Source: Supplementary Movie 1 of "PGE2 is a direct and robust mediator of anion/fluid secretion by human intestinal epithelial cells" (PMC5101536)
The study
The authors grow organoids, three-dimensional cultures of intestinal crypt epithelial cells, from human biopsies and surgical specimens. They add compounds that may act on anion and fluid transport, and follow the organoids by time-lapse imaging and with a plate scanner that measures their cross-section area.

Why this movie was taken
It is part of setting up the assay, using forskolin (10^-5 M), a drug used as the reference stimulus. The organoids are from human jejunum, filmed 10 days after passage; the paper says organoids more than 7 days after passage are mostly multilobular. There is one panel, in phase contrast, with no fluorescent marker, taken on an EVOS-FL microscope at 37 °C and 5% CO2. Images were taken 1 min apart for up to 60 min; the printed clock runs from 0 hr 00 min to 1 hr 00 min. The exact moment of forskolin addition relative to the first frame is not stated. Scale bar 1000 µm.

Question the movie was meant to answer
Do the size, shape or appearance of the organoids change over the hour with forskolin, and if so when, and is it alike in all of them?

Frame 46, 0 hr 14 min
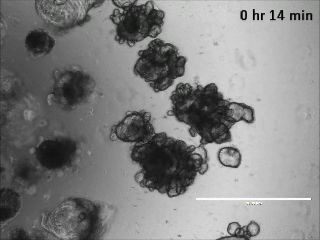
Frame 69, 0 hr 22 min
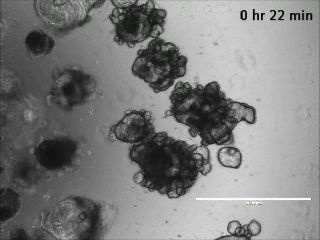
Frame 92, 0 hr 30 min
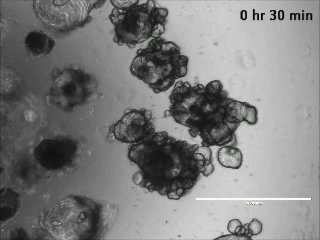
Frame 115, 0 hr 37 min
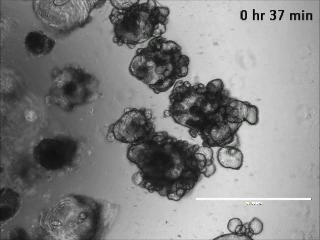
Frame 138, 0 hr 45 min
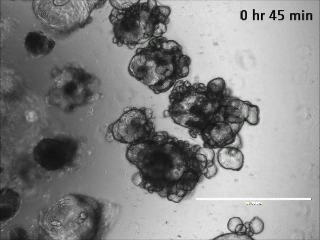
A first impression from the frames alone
Buds are smoothed away on one side while neighbouring buds on the same organoid persist. Seen: the organoid above the central one starts with buds all round. It later shows a smooth, thin-walled arc on the side facing the dim far side of the field, while the opposite side keeps dark, distinct buds. The central organoid's lower margin on the same side smooths in a similar way, and the densest organoid develops a smooth flank lobe. Inference: pressure may unfold and absorb some buds into a common lumen, while other buds resist because they have narrow necks, stiffer crypt walls or separate lumens. The similar orientation in several organoids hints at a gel-stiffness or drop-geometry influence, although three examples could coincide. The notes describe clearing and bud spreading but not selective loss of buds.

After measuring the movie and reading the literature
One swelling gut organoid smooths unevenly, keeping buds
In one of five measured human gut organoids, filling with fluid under forskolin clearly flattened one bumpy flank, mostly within ten minutes, while lobes on the opposite side stayed recognisable; a side shared by all the organoids was not shown.

The movie cannot give the test this claim most needs, a z-stack showing that the smoothed edge is the same wall rather than another lobe covering intact buds. It also has no unstimulated control, washout or crypt marker. What follows is a description of outlines.

Forskolin makes intestinal epithelium secrete fluid into its lumen, so a budded organoid must stretch. In one of five measured organoids, the one above the central one, it stretches unevenly. Its left flank goes from a row of bumps to a smooth, thin-looking arc while lobes on the right stay recognisable. The concave area on the left fell from 12.6% to 3.6% in about 10 min and to 0.6% by the end; on the right it fell from 7.8% to 3.8%, with about 40% radial growth on both sides. Most of the change thus precedes frame 46. The contrast is one of degree: the right side smooths too, and the residual roughness measure separates the sides less (1.35 to 0.67 px against 1.21 to 0.91 px). A clean background patch did not drift.

The other examples are weaker. The central organoid's margin was already largely straight, two buds there persist, and its numbers return towards the start at 60 min. The densest organoid forms a smooth flank lobe, but whether that flank smooths more than its bottom edge depends on the threshold. Two further organoids give mixed results: at two of three thresholds their left arcs became no smoother, at the third they did, and one lost concavity in its west sector by another measure. A common side is therefore not supported, nor firmly excluded.

By eye, the PGE2 and VIP movies show a waist or notch flattening while buds remain. With acetylcholine a compartment clears but no bud is lost; with bradykinin nothing changes; day-1 spheroids have no buds to test.

The simplest reading is that a main lumen inflates and its wall takes up shallow folds. Why other buds persist (neck, stiffness, separate lumen) is untested.

The paper prints this same organoid in Fig. 1a, where the arc and lobes are plain, with only 'continuous swelling' in the caption. PMC11999871 reports that PGE inflation opens bulged crypts but not budded ones, in separate organoids with 3D and myosin imaging. What remains new is the possible side-by-side occurrence in one human organoid, with crypt identity unproved. I call it a new case of a known kind, of modest interest.

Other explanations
1. A separate out-of-plane lobe comes to cover intact buds in projection (the first reader's own refuter). The deciding z-stack does not exist. For: single plane; dark bud-like bodies inside the smooth outline. Against: A's outline flattens gradually without a visible second edge crossing it. About 0.25 for A, 0.4 for C.
2. Gel stiffness or drop geometry sets a common side. For: A, C at all thresholds, and D's W sector in the mask measure smooth on the left. Against: D's and E's left arcs rise at two of three thresholds; B is equivocal and was partly straight at the start. Five organoids, mixed result. About 0.1.
3. Illumination, halo or compression. Against: the paper's higher-resolution still shows the same arc; E on the dim side keeps bumps. About 0.03.
4. Drift or focus. Drift is excluded by a clean patch at 0 px. Focus was not measured and may soften fine outline. About 0.05.
5. Growth alone smooths a shape. For: A's right arc smooths too. Against: equal growth left and right but unequal remaining concavity. May explain the twofold common part.

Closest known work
PMC11999871 (Nat Phys 2025; opened by passages) is the nearest. Same: PGE-driven lumen inflation within 15-30 min opens bulged crypts and leaves budded ones closed, with a model and myosin imaging. Differs: separate organoids at different stages, 3D imaging; here possibly both outcomes on one 10-day human jejunal organoid under forskolin, without markers. What is left as new: only that co-existence, in one organoid, with crypt identity unproved.
Yang et al. 2021 (PMC7611267; could not be opened): cited there for the same PGE result; known to me only through that text.
PMC12164025 (commentary; only the search opening seen): not opened.
PMC5101536 (source, opened): prints the picture without comment.

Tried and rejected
Inside-out outline kymograph: failed once the sac turned brighter than threshold; replaced by the outermost crossing. Phase-correlation drift (up to 11 px): its patch is suspected to take in growing organoids or halos; a clean patch gives 0 px. A check printed nothing; rerun lighter. Watershed masks mix touching neighbours late, so their last points are not relied on. Common smoothing side: not supported, mixed over five organoids. The first reader's second example (B) as a clear case: rejected. Searches found no paper on selective bud loss in forskolin-swollen human organoids beyond those named; the search covers open titles and abstracts only.

